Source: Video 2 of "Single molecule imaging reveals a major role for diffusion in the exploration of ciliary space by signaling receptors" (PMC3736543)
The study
The authors label individual membrane proteins, the receptor SSTR3 and the Hedgehog signal transducer Smoothened (Smo), in primary cilia of live mouse kidney collecting duct cells (IMCD3), and ask how diffusion and motor-driven intraflagellar transport each contribute to their movement.

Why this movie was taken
It is part of the basic description of Smo in cilia; the caption mentions no drug treatment. Cells stably express AP-Smo-YFP (red, pseudo-colour), which marks the cilium. They also express a biotin ligase in the ER, so the extracellular tag on Smo is biotinylated. A very low concentration of monovalent streptavidin-Alexa647 (green, pseudo-colour) then labels only a few Smo molecules on the cell surface; the dye can bleach during imaging. T marks the cilium tip, B its base. One panel, widefield fluorescence, 60 frames about 0.5 s apart; printed clock 0 to 29 s. Scale bar 2 µm.

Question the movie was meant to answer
How do individual labelled Smo molecules behave over time in the cilium, relative to its tip and base?

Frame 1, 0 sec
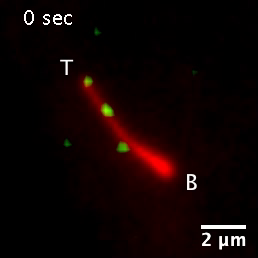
The primary cilium is a single antenna of kidney collecting duct cells: a microtubule axoneme wrapped in membrane that is continuous with the plasma membrane but separated from it by a diffusion barrier at the base. Smo, a seven-pass membrane protein, relays Hedgehog signals from here. From other work, Smo cycles through cilia even without pathway activation and accumulates when Patched inhibition is lifted. Once inside, it could diffuse laterally in the membrane, ride intraflagellar transport trains (kinesin-2 toward the tip, dynein-2 toward the base), or bind something and pause. Bulk fluorescence averages these behaviours, so only a few surface Smo molecules carry Alexa647.

At the start, Smo-YFP fills a cilium about 5.5 µm long, showing that this cell already holds Smo there, probably helped by overexpression. Its signal is stronger toward the base, through more Smo or simply because the tilted shaft leaves focus. One labelled Smo sits at the tip, a brighter one lies roughly 1.5 µm below it, and a third lies beside the mid-shaft, slightly off axis, so its ciliary membership is uncertain. Fainter spots away from the cilium may be Smo on the cell body membrane or stray dye. One frame cannot distinguish bound from moving molecules.

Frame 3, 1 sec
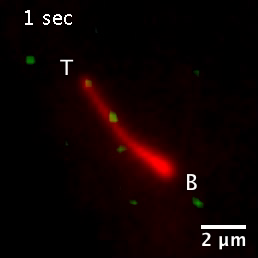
Two Smo molecules in the same ciliary membrane are behaving differently, as expected if Smo switches between moving and held states. The molecule below the tip moved about 0.4 µm toward the base in roughly a second, most of it in the second half, while staying on the Smo-YFP shaft. Lateral diffusion could easily produce such a step, and retrograde transport by dynein-2, typically around half a micrometre per second, could match it too. One short, uneven displacement cannot separate them; a sustained run at constant speed would favour the motor.

The tip molecule shifted by only about 0.1 µm, close to localisation error. A freely diffusing ciliary protein would often travel several times farther in this time, so it is probably held by a tip-associated partner, though a brief chance pause remains possible.

The molecule beside the mid-shaft also stayed put, off the axis, which weakens the case that it is in the cilium. The labels dimmed without vanishing, so these Smo molecules can still be followed.

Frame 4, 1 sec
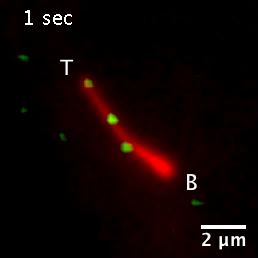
The Smo molecule below the tip has stopped its baseward movement. It shifted less than 0.1 µm over this half second, within localisation error, where a steady dynein-2 run at typical speed would have carried it about 0.25 µm. A step followed by a halt fits diffusion or brief binding better than continuous transport, although a motor can pause or release its cargo.

The tip molecule again held its place, so it has now been nearly immobile for longer. This strengthens the case for a tip-associated partner, still without proving one.

The mid-shaft label appears about 0.25 µm closer to the cilium and overlaps the edge of the Smo-YFP shaft, but it was barely detectable a moment ago, so its earlier position was poorly defined. Compared with its bright start it is only about 0.15 µm closer, which is little more than localisation error and no evidence that this Smo moved into the cilium. Its membership stays unresolved. All three labels brightened, most likely from focus or dye emission rather than recruitment of more Smo.

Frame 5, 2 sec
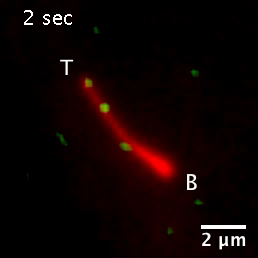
The Smo molecule below the tip has reversed direction, moving about 0.6 µm toward the tip in roughly half a second, to slightly tipward of where it began. A baseward step, a halt and then a larger tipward step are what lateral diffusion in the ciliary membrane would produce: with a diffusion coefficient of a few tenths of a µm²/s, as reported for Smo in mammalian cilia (about 0.26 µm²/s, PMC9300729), steps of about half a micrometre are expected. Kinesin-2 trains in these cells usually travel near 0.45 µm/s (PMC4171540), so this step, at over 1 µm/s, is too fast for ordinary anterograde transport. A single step cannot exclude a motor-driven component.

The tip molecule still has not moved beyond localisation error, so Smo mobility clearly differs within one continuous membrane, and local binding at the tip becomes more likely. The mid-shaft molecule also held its position at the shaft edge and dimmed, perhaps through focus or dye emission. Of the faint off-cilium labels, several disappear and come back at the same places, so at least these are probably stuck dye or immobile surface Smo with a flickering dye rather than random noise.

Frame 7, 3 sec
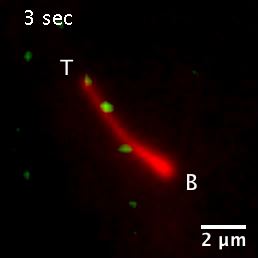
The mobile Smo molecule below the tip has stayed put after its large step. It remained within about 0.1 µm over roughly a second, whereas free diffusion at the rate suggested earlier would typically carry it 0.5 to 0.7 µm along the shaft, and an ordinary transport train about 0.5 µm. That argues against a continuing motor run. Brief binding to an axoneme-linked partner or a stalled train is possible, but neither is visible, and two small steps in succession also occur by chance if this Smo simply diffuses more slowly than the published average.

The tip molecule remains held, extending its confinement to about 3 seconds.

The mid-shaft molecule still sits roughly 0.3 µm from the shaft axis, while the other two lie slightly to the opposite side of it. It is therefore about 0.45 µm from the line the other labels follow, much farther than a typical ciliary radius, so it is probably on adjacent cell membrane or is stuck dye. Some off-cilium labels again persisted in place across frames, as expected for immobile surface Smo or stuck dye.

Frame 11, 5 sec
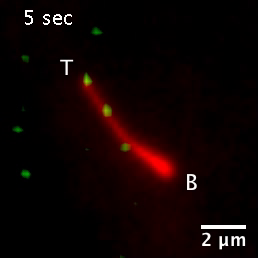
The Smo molecule below the tip is moving again in both directions. After staying put for another half second, it jumped about 0.45 µm toward the tip, then turned back in two baseward steps of roughly 0.25 µm each, ending about 0.15 µm baseward of its earlier stop. The reversal fits lateral diffusion. Release from a brief hold is possible, but a run of small steps followed by larger ones does not by itself show that anything held it. The two return steps, at about 0.5 µm/s, are close to retrograde train speeds in these cells, but a two-step run is too short to distinguish transport from chance.

The tip molecule nearly disappeared once, then reappeared within 0.1 µm of the same place. This is probably the same Smo with a flickering dye, not replacement by another, and extends its confinement to about 5 seconds, strengthening the case for stable tip binding.

The mid-shaft molecule has now stayed within about 0.1 µm for over three seconds, so it too is probably held, but its off-axis position suggests that the hold is outside the cilium.

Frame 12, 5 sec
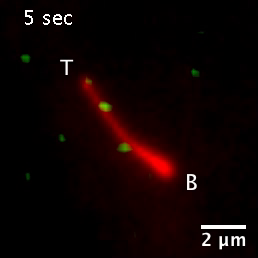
The mobile Smo molecule's baseward run has ended. It moved about 0.2 µm back toward the tip over this half second, whereas a dynein-2 train at typical speed would have carried it roughly 0.25 µm farther toward the base. The run therefore lasted only two steps, which weakens the transport reading and fits lateral diffusion in the ciliary membrane, perhaps slowed by brief binding. The step is only modestly above localisation error, so it could also be a molecule let go by its motor, or one becoming held again, and it cannot by itself show a kinesin-2 run.

The tip molecule stayed within about 0.1 µm but dimmed sharply, as it did before its earlier near-disappearance. Dye flicker or a focus change explains this better than Smo leaving the tip, since no label moved away down the shaft.

The mid-shaft molecule brightened without moving and is still probably held, with its ciliary membership unresolved.

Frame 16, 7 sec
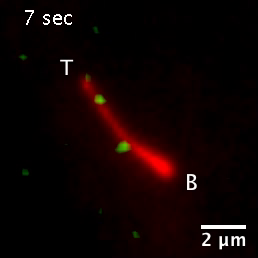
The Smo molecule below the tip has moved tipward and slowed again. It barely moved for half a second, stepped about 0.25 µm, then drifted only about 0.1 µm over the last second. That step alone is near kinesin-2 speed, but the slowdown means no sustained run, so slow lateral diffusion remains the simpler reading; brief binding or a stalled train is also possible.

The tip molecule brightened, vanished, then returned dimly within about 0.2 µm of its site. Repeated recovery there favours a flickering dye on one retained Smo, now for about 7 seconds, over departure and replacement.

The mid-shaft label appeared about 0.3 µm farther from the shaft in one frame, then was back at its usual site half a second later. It was dim and misshapen at that moment, so this is probably a localisation error rather than a real excursion, and the label still behaves as something immobile beside the shaft.

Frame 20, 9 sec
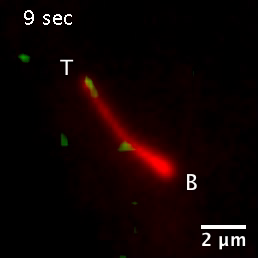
The mobile Smo molecule stayed almost in place, then apparently moved toward the tip. It remained within about 0.1 µm for 1.5 seconds, following its earlier slowdown, while a typical kinesin-2 train would have travelled roughly 0.7 µm. Over the last half second its label shifted about 0.4 µm tipward, to roughly half a micrometre from the tip label, and now partly merges with it into one elongated signal. At about 0.8 µm/s that step is faster than typical kinesin-2 transport, and the preceding stillness argues against a sustained run; diffusion explains both, with or without a brief hold. The merging reflects limited optical resolution and does not show Smo binding to Smo; because both labels are now dim, their identities are less certain from here.

The tip molecule vanished once and returned within about 0.2 µm, so a flickering dye on one retained Smo is still likely, now for about 9 seconds, although exchange cannot be ruled out. The mid-shaft molecule only jittered beside the shaft, leaving its ciliary membership unresolved.

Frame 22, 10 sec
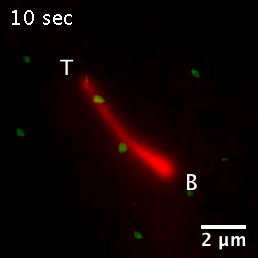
The mobile Smo molecule has turned back from near the tip, so reaching this region did not trap it as the tip molecule seems to be trapped. Its label stayed within about 0.1 µm for the first half second, then moved about 0.4 µm toward the base. At roughly 0.8 µm/s this is somewhat faster than typical dynein-2 transport but ordinary for lateral diffusion, although a single step cannot exclude a motor. A pause followed by a reversal again fits diffusion with brief restraint.

The two labels have separated, so their earlier merging was probably just proximity. The tip label vanished, then returned as a barely detectable signal at its old site. That fits a flickering dye on retained Smo, but the signal is so weak that continued retention is now less certain, and a swap of identities while the labels overlapped remains possible.

The mid-shaft molecule shifted little and still lies beside the shaft, leaving its ciliary membership unresolved.

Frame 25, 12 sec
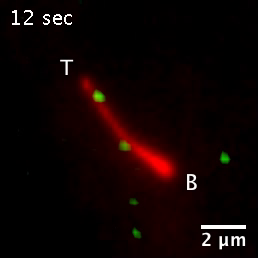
The mobile Smo molecule is staying in one short stretch of ciliary membrane below the tip. Over about 1.5 seconds it stepped roughly 0.15 µm tipward, 0.2 µm back toward the base and then 0.15 µm tipward, ending within about 0.15 µm of its start. A typical transport train would have carried it 0.4 to 0.7 µm one way, so no train is carrying it steadily. Slow diffusion is enough to explain such small back-and-forth steps, which barely exceed localisation error; a loose restraint is possible but not needed.

The tip label recovered clearly at its old site, which eases my doubt that Smo was still held there, then disappeared for the last second. A dark or bleached dye is likeliest, given its earlier flicker. Exit toward the base cannot be excluded, as the remaining label brightened and two molecules could now overlap.

The mid-shaft molecule shifted only about 0.15 µm and again touches the shaft's edge, leaving its ciliary membership unresolved.

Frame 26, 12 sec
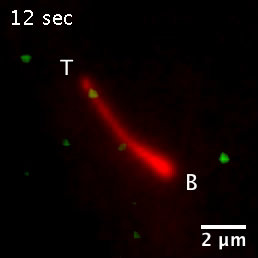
The mobile Smo molecule is drifting tipward again, still within the distal stretch of membrane it has been exploring. Its label moved about 0.25 µm along the shaft over this half second and now lies 0.5 to 0.6 µm short of the tip. That is about one step of typical kinesin-2 transport, but earlier steps this size soon stopped or reversed, so slow lateral diffusion remains the simpler reading.

The tip label is still missing, which makes a long dark state or bleaching likelier than its earlier brief flickers. The mobile label has also dimmed without a second one separating from it, so its previous brightness probably reflected dye emission or focus more than two overlapping Smo molecules, though bleaching of one of two cannot be excluded.

The mid-shaft molecule dimmed and shifted only about 0.1 µm, still beside the shaft. A label nearly 3 µm beyond the tip has come back at a place where it has flickered since the first seconds, so it is stuck dye or immobile Smo on the cell surface and not Smo that has left the cilium.

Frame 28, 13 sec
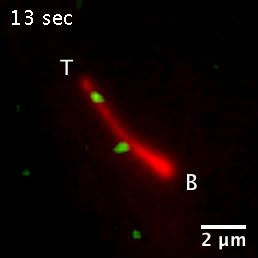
The mobile Smo molecule has reversed again and stopped, so the tipward drift I described was not the start of a transport run. It moved about 0.25 µm toward the base in the first half second, cancelling its last tipward step, then stayed within localisation error for the next. A dynein-2 train would have carried it farther in that time. Slow diffusion remains simpler; staying in the same distal stretch for about three seconds is compatible with it and does not require a restraint.

The tip label has been missing for about 2.5 seconds, far longer than its earlier dark periods, so bleaching is increasingly likely. No second label has separated from the mobile one, so the frames give no sign of exit down the shaft.

The mid-shaft molecule brightened strongly without moving, probably through dye emission or focus, though a second labelled Smo arriving is possible. The Smo-YFP outline is the same still reference throughout, so it cannot report cilium movement; but the mobile label still follows the shaft, so a shifted cilium is an unlikely cause of this molecule's offset.

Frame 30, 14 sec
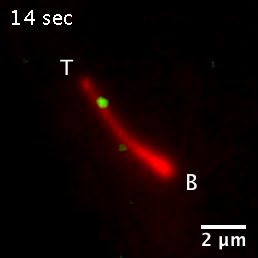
The mobile Smo molecule is slipping back down the distal cilium in uneven steps. It moved about 0.25 µm toward the base in the first half second, then only about 0.1 µm in the next, and now lies just over 1 µm from the tip. With the earlier baseward step and pause, it has covered roughly 0.55 µm in about two seconds, or nearly 0.3 µm/s. That average is within the range of retrograde trains in this study's cells, where GFP-IFT88 moves baseward at roughly 0.2 to 0.35 µm/s, so a slow or pausing train fits as well as slow diffusion does. The run is still short and lies within membrane the molecule has already explored, so neither is favoured.

The tip label stays dark, now for about 3.5 seconds, which further favours bleaching over blinking; unseen exit of that Smo cannot be excluded.

The mid-shaft molecule faded after its bright moment without moving beyond localisation error. Transient dye emission or focus explains this better than stable arrival of a second Smo, though a brief visitor remains possible.

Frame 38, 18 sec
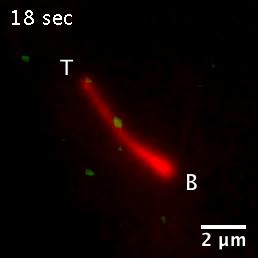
The mobile Smo molecule has left the distal stretch it had been exploring and now lies about 2.3 µm from the tip, farther baseward than at any earlier point. It crept only about 0.2 µm in the first 1.5 seconds, stepped roughly 0.35 µm, halted for half a second, then moved another 0.5 µm or so before slowing. No tipward reversal beyond localisation error appeared, and the average, 0.25 to 0.3 µm/s, equals the speed of retrograde IFT88 trains in this study's cells. Intermittent dynein-2 transport is therefore more plausible than before, although the uneven steps are not the constant glide of a train and slow diffusion could also produce this path.

A label reappeared faintly at the tip, vanished, then returned, so I was too quick to favour bleaching. Retained Smo with a dye capable of long dark periods is likely, although arrival of another labelled Smo cannot be excluded.

The mid-shaft molecule flickered at essentially the same off-axis site, so its ciliary membership remains unresolved.

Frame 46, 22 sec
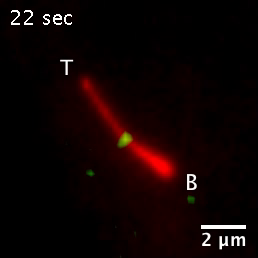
The mobile Smo molecule has moved farther down the cilium than before and then stopped advancing, just past mid-shaft and about 3 µm from the tip. It covered roughly 0.7 µm baseward over the first two seconds without reversing, at about 0.35 µm/s. Since 12 seconds it has gone about 2.4 µm baseward in eight seconds, with nearly every half-second step in that direction, at an average of 0.3 µm/s, the speed of retrograde IFT88 trains in this study's cells. Unbiased diffusion would rarely keep one direction so long, so part of this journey was plausibly driven by dynein-2, although no motor is labelled and a chance run remains possible. It then stayed within about 0.15–0.2 µm for some two seconds, when such a train would have carried it about 0.6 µm, so a paused train, release of cargo or slow diffusion are all possible.

The mid-shaft molecule was undetectable at first, then reappeared near its old off-axis site. The two labels now blur into one elongated, then compact signal, which shows proximity rather than binding and makes their identities less certain from here.

The tip label was undetectable after the start of this interval. Another long dark state or bleaching is likely; exit is not seen.

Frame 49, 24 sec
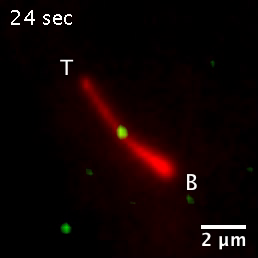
The mobile Smo molecule has probably begun to move back toward the tip from its farthest point past mid-shaft, so its baseward travel has not carried it on to the base. It took two tipward steps of about 0.2–0.25 µm each in the first second, then slipped roughly 0.15 µm baseward, ending just under 3 µm from the tip. Those two steps match kinesin-2 speed, but they were brief and not sustained, so diffusion is the simpler reading here. The return does not tell what drove the earlier baseward journey: a train could have dropped the molecule, after which it would diffuse either way.

The off-axis mid-shaft label is no longer distinct: the blurred signal narrowed to one compact spot on the shaft, suggesting one dye went dark or bleached. That spot dimmed, then brightened, so I cannot be sure which molecule remains, and part of the first step may reflect two labels separating.

The tip label stayed dark. A bright new label several micrometres away cannot be traced to ciliary Smo.

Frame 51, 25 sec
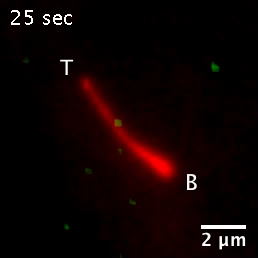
The labelled Smo on the shaft has moved tipward again, undoing much of its earlier baseward travel. It stayed within about 0.1 µm for the first half second, then shifted roughly 0.45 µm in the next, to about 2.3 µm from the tip, close to where it was at 18 seconds. At about 0.9 µm/s, this single step is faster than typical kinesin-2 transport, and it followed a still moment, so lateral diffusion remains the simpler reading for the return. The earlier baseward run could still have been partly motor-driven.

The label dimmed sharply over the same second. Dye emission or focus could cause this, but so could one of two overlapping labels going dark, which would make part of the step apparent rather than real.

The tip label stayed undetectable. A faint label about half a micrometre beside the shaft lies within 0.2 µm of where the mid-shaft molecule used to be, so it is probably that label coming back, although it is too dim to place well.

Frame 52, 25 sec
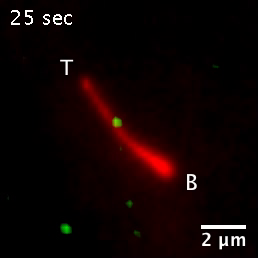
The labelled Smo on the shaft barely moved after its tipward step, so that step was not the start of a kinesin-2 run. It stayed within 0.1 µm of its position about 2.3 µm from the tip, where typical transport would have carried it roughly 0.2 µm. Slow diffusion fits, as more than a third of its half-second steps so far have been this small; brief binding or a pausing train cannot be excluded.

Its label brightened strongly in place, so the preceding dimming was more likely temporary than permanent loss of one of two overlapping dyes, although a blinking second label remains possible. Off the cilium, one label brightened while another faded, both almost in place, which favours separate fluctuations in dye emission over a shared focus change.

The tip label is still undetectable, and the faint label beside the shaft has nearly vanished, so neither shows whether its Smo stayed or left.

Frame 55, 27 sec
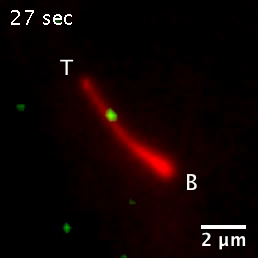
The labelled Smo on the shaft has resumed moving toward the tip and then slowed. It took two tipward steps of about 0.2-0.25 µm in successive half seconds, then stayed within about 0.1 µm, ending roughly 1.9 µm from the tip. Those steps match typical kinesin-2 speed, but the run ended within a second. Since 24 sec the molecule has moved about 0.9 µm tipward at roughly 0.3 µm/s including halts, with no clear reversal. Intermittent anterograde transport could do this, but so could slow diffusion, and the stretch is too short to favour a motor.

Its label dimmed during the first step and recovered, consistent with dye flicker on one molecule.

The faint label beside the shaft reappeared at the same site, then vanished, suggesting a flickering, immobile dye outside the cilium. The tip label remains dark, now for about eight seconds, so bleaching or unseen exit of that Smo cannot be distinguished.

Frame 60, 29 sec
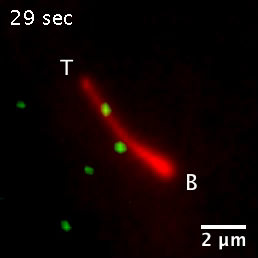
The labelled Smo on the shaft is still creeping toward the tip, but too slowly and unevenly for uninterrupted kinesin-2 transport. It wavered by about 0.15 µm each way in the first second, took two tipward steps of about 0.1 and 0.2 µm, then halted, for a net gain of about 0.35 µm over roughly 2.5 seconds, where a typical train would cover about 1.1 µm. Slow diffusion accounts for this part most simply, though a motor may have driven part of the return. The molecule ends about 1.5 µm from the tip, near its starting point, so if it is the same Smo throughout, its excursion past mid-shaft delivered it to neither end.

A label reappeared beside mid-shaft and flickered almost in place, nearly half a micrometre off axis and within about 0.15 µm of where the mid-shaft label stood in the first seconds. The other label stays on the shaft, so a shifted cilium is an unlikely cause; this is probably Smo on neighbouring membrane or stuck dye.

The tip label remains dark, leaving that Smo's fate unknown.

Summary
Smo reaches the primary cilium from the cell body, where it relays Hedgehog signals, and inside it can diffuse in the membrane, bind partners or ride intraflagellar transport. Smo-YFP fills the cilium in what is a single still reference image, so it cannot report changes in total Smo; sparse labels exposed single-molecule behaviour. From 0 to about 11 seconds one Smo stayed within localisation error of the tip, with flickering dye. A label reappeared there faintly between 16 and 18 seconds, then stayed dark, so that molecule's fate is unknown.

A second Smo wandered along the shaft in uneven steps. It shuttled between roughly 0.5 and 2 µm from the tip until about 14 seconds, travelled baseward to about 3 µm by 20–22 seconds, and returned to about 1.5 µm by 29 seconds. Its identity is less certain where labels overlapped, near 9 and 22 seconds. Slow diffusion, at about 0.05 µm²/s, explains most of the track, including its still moments; a motor may have driven the baseward journey. A third label flickered at one fixed place beside mid-shaft, about half a micrometre from the line the other labels follow, and was probably outside the cilium. Many labels off the cilium flickered at fixed places in the same way. No entry or exit was seen.

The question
The movie answers partly. Individual Smo molecules behave differently within one cilium. The frames at 0 and 5 seconds show Smo retained at the tip. The mobile Smo is at almost the same place in both, although it moved and reversed between them. It lies about 0.8 µm from the tip at 12 seconds, about 3 µm away at 22 seconds and back near its start at 29 seconds. Its half-second steps, typically 0.1 to 0.2 µm, form one continuous range, and small steps do not come in groups, so temporary binding on the shaft is possible but not shown. Smo on average diffuses about five times faster in other work (0.26 µm²/s, PMC9300729), so this molecule was slow, for reasons the movie does not show. With two convincing ciliary molecules, half-second sampling, dye blinking and no motor label, the movie cannot measure how much transport contributes or how often tip retention occurs; published estimates for Smo run from about 1% to a third of its movement (PMC9300729).

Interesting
1. Smo at the tip did not exchange visibly with the shaft, while the mobile Smo came within about half a micrometre of it and turned back. This could mean limited or occupied tip-binding sites, or simply that it never reached them. Retention is fairly sure for the first 11 seconds; the cause is a guess. Test with many tracks and blink-resistant dyes, with or without tip proteins such as Kif7.

2. From 12 to 20 seconds the mobile Smo went 2.4 µm baseward with almost no reversal, averaging 0.3 µm/s. That is the speed of retrograde IFT88 trains in this study's own cells (roughly 0.2 to 0.35 µm/s), and diffusion with the same steps would rarely keep one direction so long. Intermittent dynein-2 transport could explain it, but I noticed this stretch afterwards, and chance is possible. Confidence is low to moderate. Image Smo with a labelled IFT protein, faster, while acutely inhibiting dynein-2.

3. No clearly ciliary label was followed in the proximal 2 µm, although Smo-YFP was brightest there. Slow access to that membrane, focus or too few labels could explain this; the last is likeliest, since in the companion movie a single SSTR3 was followed to about 1 µm from the base. Map many tracks against cilium height, with and without pathway activation.

